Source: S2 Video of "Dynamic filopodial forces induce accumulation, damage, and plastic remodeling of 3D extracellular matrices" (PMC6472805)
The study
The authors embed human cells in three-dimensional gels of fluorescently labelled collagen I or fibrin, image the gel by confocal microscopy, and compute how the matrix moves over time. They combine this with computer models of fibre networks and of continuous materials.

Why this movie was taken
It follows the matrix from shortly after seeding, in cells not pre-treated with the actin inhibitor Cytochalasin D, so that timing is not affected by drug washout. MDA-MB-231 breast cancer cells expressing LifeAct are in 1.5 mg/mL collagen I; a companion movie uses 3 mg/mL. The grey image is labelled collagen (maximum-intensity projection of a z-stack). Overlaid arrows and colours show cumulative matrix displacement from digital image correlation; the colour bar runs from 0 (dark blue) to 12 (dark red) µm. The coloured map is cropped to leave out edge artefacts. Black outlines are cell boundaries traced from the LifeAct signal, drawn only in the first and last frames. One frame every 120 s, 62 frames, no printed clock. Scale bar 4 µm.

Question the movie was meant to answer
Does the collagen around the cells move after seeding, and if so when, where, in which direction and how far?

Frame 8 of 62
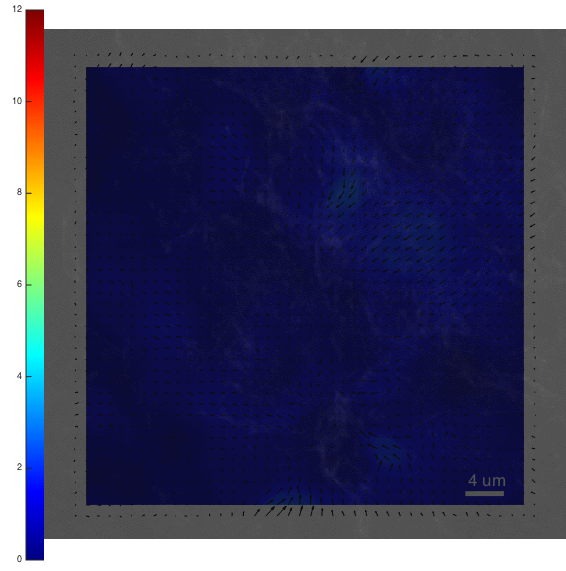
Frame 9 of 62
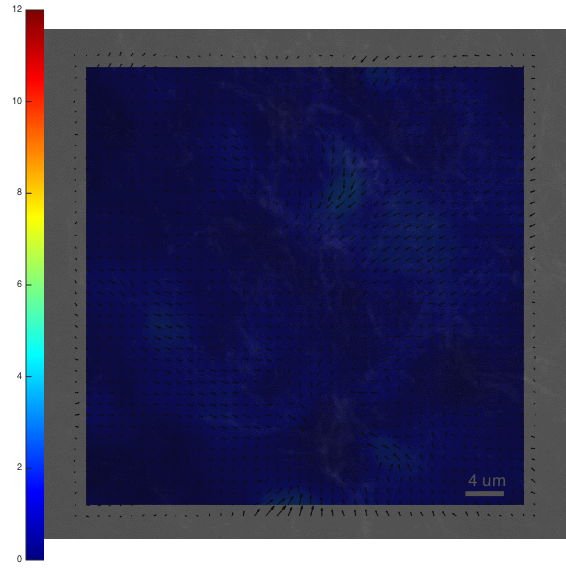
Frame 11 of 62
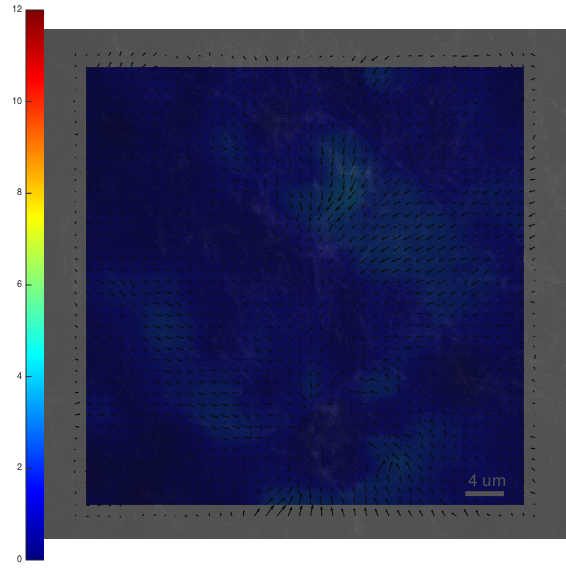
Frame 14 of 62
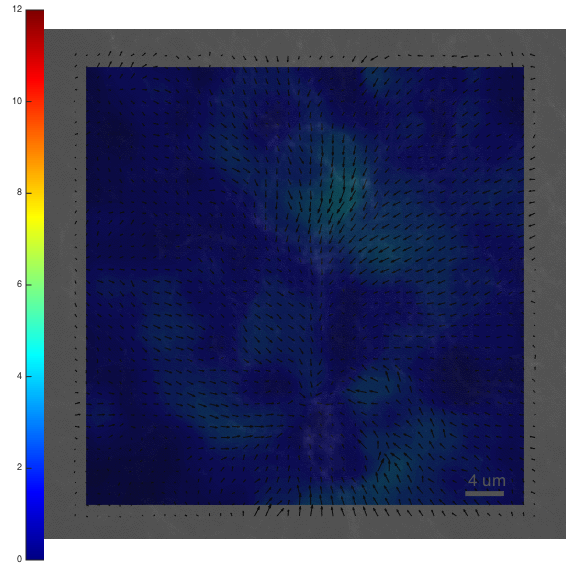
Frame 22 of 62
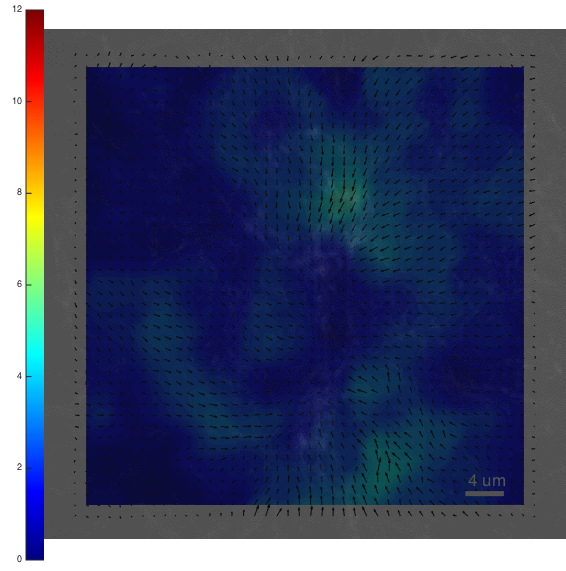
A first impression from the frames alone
A curved belt moves first at its far end and borders a pocket that hardly moves. A distinct spot about 20 µm from the lower cell appears at frame 9, before collagen nearer the cell moves comparably. By frames 11-14 it has joined a crescent leading to the cell. The pocket between the crescent and the gap stays low for the whole movie. Displacement from a contracting cell in a uniform elastic gel should decay with distance, so this order suggests transmission along a few connected fibres. The steep drop from belt to pocket also implies local shear or compression, possibly fibre buckling away from any cell. A motion source out of plane is an alternative.

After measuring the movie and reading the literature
Collagen moves in an uneven, curved belt
In one movie, collagen beside a cancer cell is displaced as a curved belt next to a patch that moves less; the half of the belt nearer the cell starts before the far half, which then jumps and briefly overtakes it.

The tests that would settle cause (the raw 3D field, another correlation window, deeper imaging, a force-free control) cannot be run on these files. What follows is one belt in one movie.

Collagen around these cells is not displaced evenly. To the left of the lower cell a curved belt moves beside a patch that mostly moves less. The first reader thought the belt began at its far end, which would be odd for a pull starting at a cell.

The belt is there, at roughly 2 µm by frames 11-14 and up to about 3.4 µm later. The far spot is there too, 19 µm from the lower cell and 18 µm from the upper. It is not first: the near leg passes 1 µm at frame 5 and the far end at frame 8. In still frames, low displacements look almost uniformly dark blue, which hides this. Tracking the collagen texture with shared drift removed gives the same order: 1.1 against 0.3 µm at frame 5, then 1.4 against 1.9 at frame 9.

Several measurements keep the story from being simple. The strip beside the lower cell lags. Along rays from the two cells, distant collagen moved first in 13 of 28 and near collagen in 10 of 28; in the companion movie it was 2 and 13 of 20. The near leg first moves more towards the upper cell, about 56 degrees off the lower one, and turns to the lower cell by frame 9, as the left side makes a two-frame step. A simple pull by the lower cell from the start is therefore wrong.

The pocket is relatively quiet, but the map shows a lobe in it that matches the belt at frames 14-18. Tracking does not find this lobe. Tracking also underestimated a strong motion and lost a quiet patch, so neither source settles it. The belt's inner edge is generally no steeper than the rest of the map, and no fibre was seen to wrinkle, so buckling is untested.

The likeliest account, inferred, is uneven pulling on a heterogeneous network by two cells. Out-of-plane motion is open because projected stacks were analysed, and the correlation method may shape the outline.

The paper shows uneven fields and slow decay with distance; the figures and passages I opened, including Fig 6, do not describe this belt. The nearest paper opened reports large displacement fluctuations around cancer cells in collagen and attributes them to gel, shape and adhesion. What is left is the timing within one belt, a small addition.

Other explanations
1. Out-of-plane motion or a hidden cell: about 20%. For: the fast-dynamics measurements come from projected stacks (Fig 1d legend); abrupt left-sided step; near-cell strip lags, which gel above or below the cell in the projection could cause. Against: from frame 9 belt motion points to the lower cell. Not testable here.
2. Correlation artefact shaping the pattern: about 15%. For: straight upper edge near y=265, two-frame step, shared jitter, pocket lobe absent from tracking. Against: tracking recovers both belt ends' size and order. It was tuned on the same images, so it is not independent of projection.
3. Remote transmission along a few fibres with buckling in the pocket, as the first reader wrote: about 10%. For: brief far-end lead, lagging strip beside the cell, apparent compression. Against: near leg starts first; edge not unusually steep; no fibre path or wrinkling seen.

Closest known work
PMC4909212 (passages opened) is nearest: breast cancer cells in 3D collagen, displacement by image correlation. Mean deformation decays with distance but 'significant fluctuations' are attributed to structural and mechanical heterogeneity of collagen, irregular cell shape and non-uniform adhesions. Same: uneven displacement. Differs: before/after drug, 1.5 h apart. Left as new: only the minute-scale order within one belt in one movie.
PMC6472805, source (opened): slow decay, uneven maps.
PMC11244807 (passages opened): network model of fibre buckling and densified bands joining cells. Same idea as the reader's buckling; no displacement belt. The Notbohm 2015 microbuckling paper it cites, PMC4528600, could not be opened.
PMC5635002 (passages opened): plastic remodelling of collagen by cells; no such order in those passages.
PMC10400639, PMC6478854 (not opened; abstracts): long-range transmission.

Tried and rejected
Red-channel collagen was too coarsely quantised. Tracking without drift removal gave misleading directions; border strips show shared jitter of about 5 px or more and steady vertical drift, so it was redone. Border and whole-field drift estimates give the same order and similar directions. A stage jump as sole cause was rejected because the left moves more than the right. No fibre could be traced to the far spot. S1 peak finding gave many ties at low values. My own first account, a simple pull by the lower cell from the start, was rejected by the direction test.

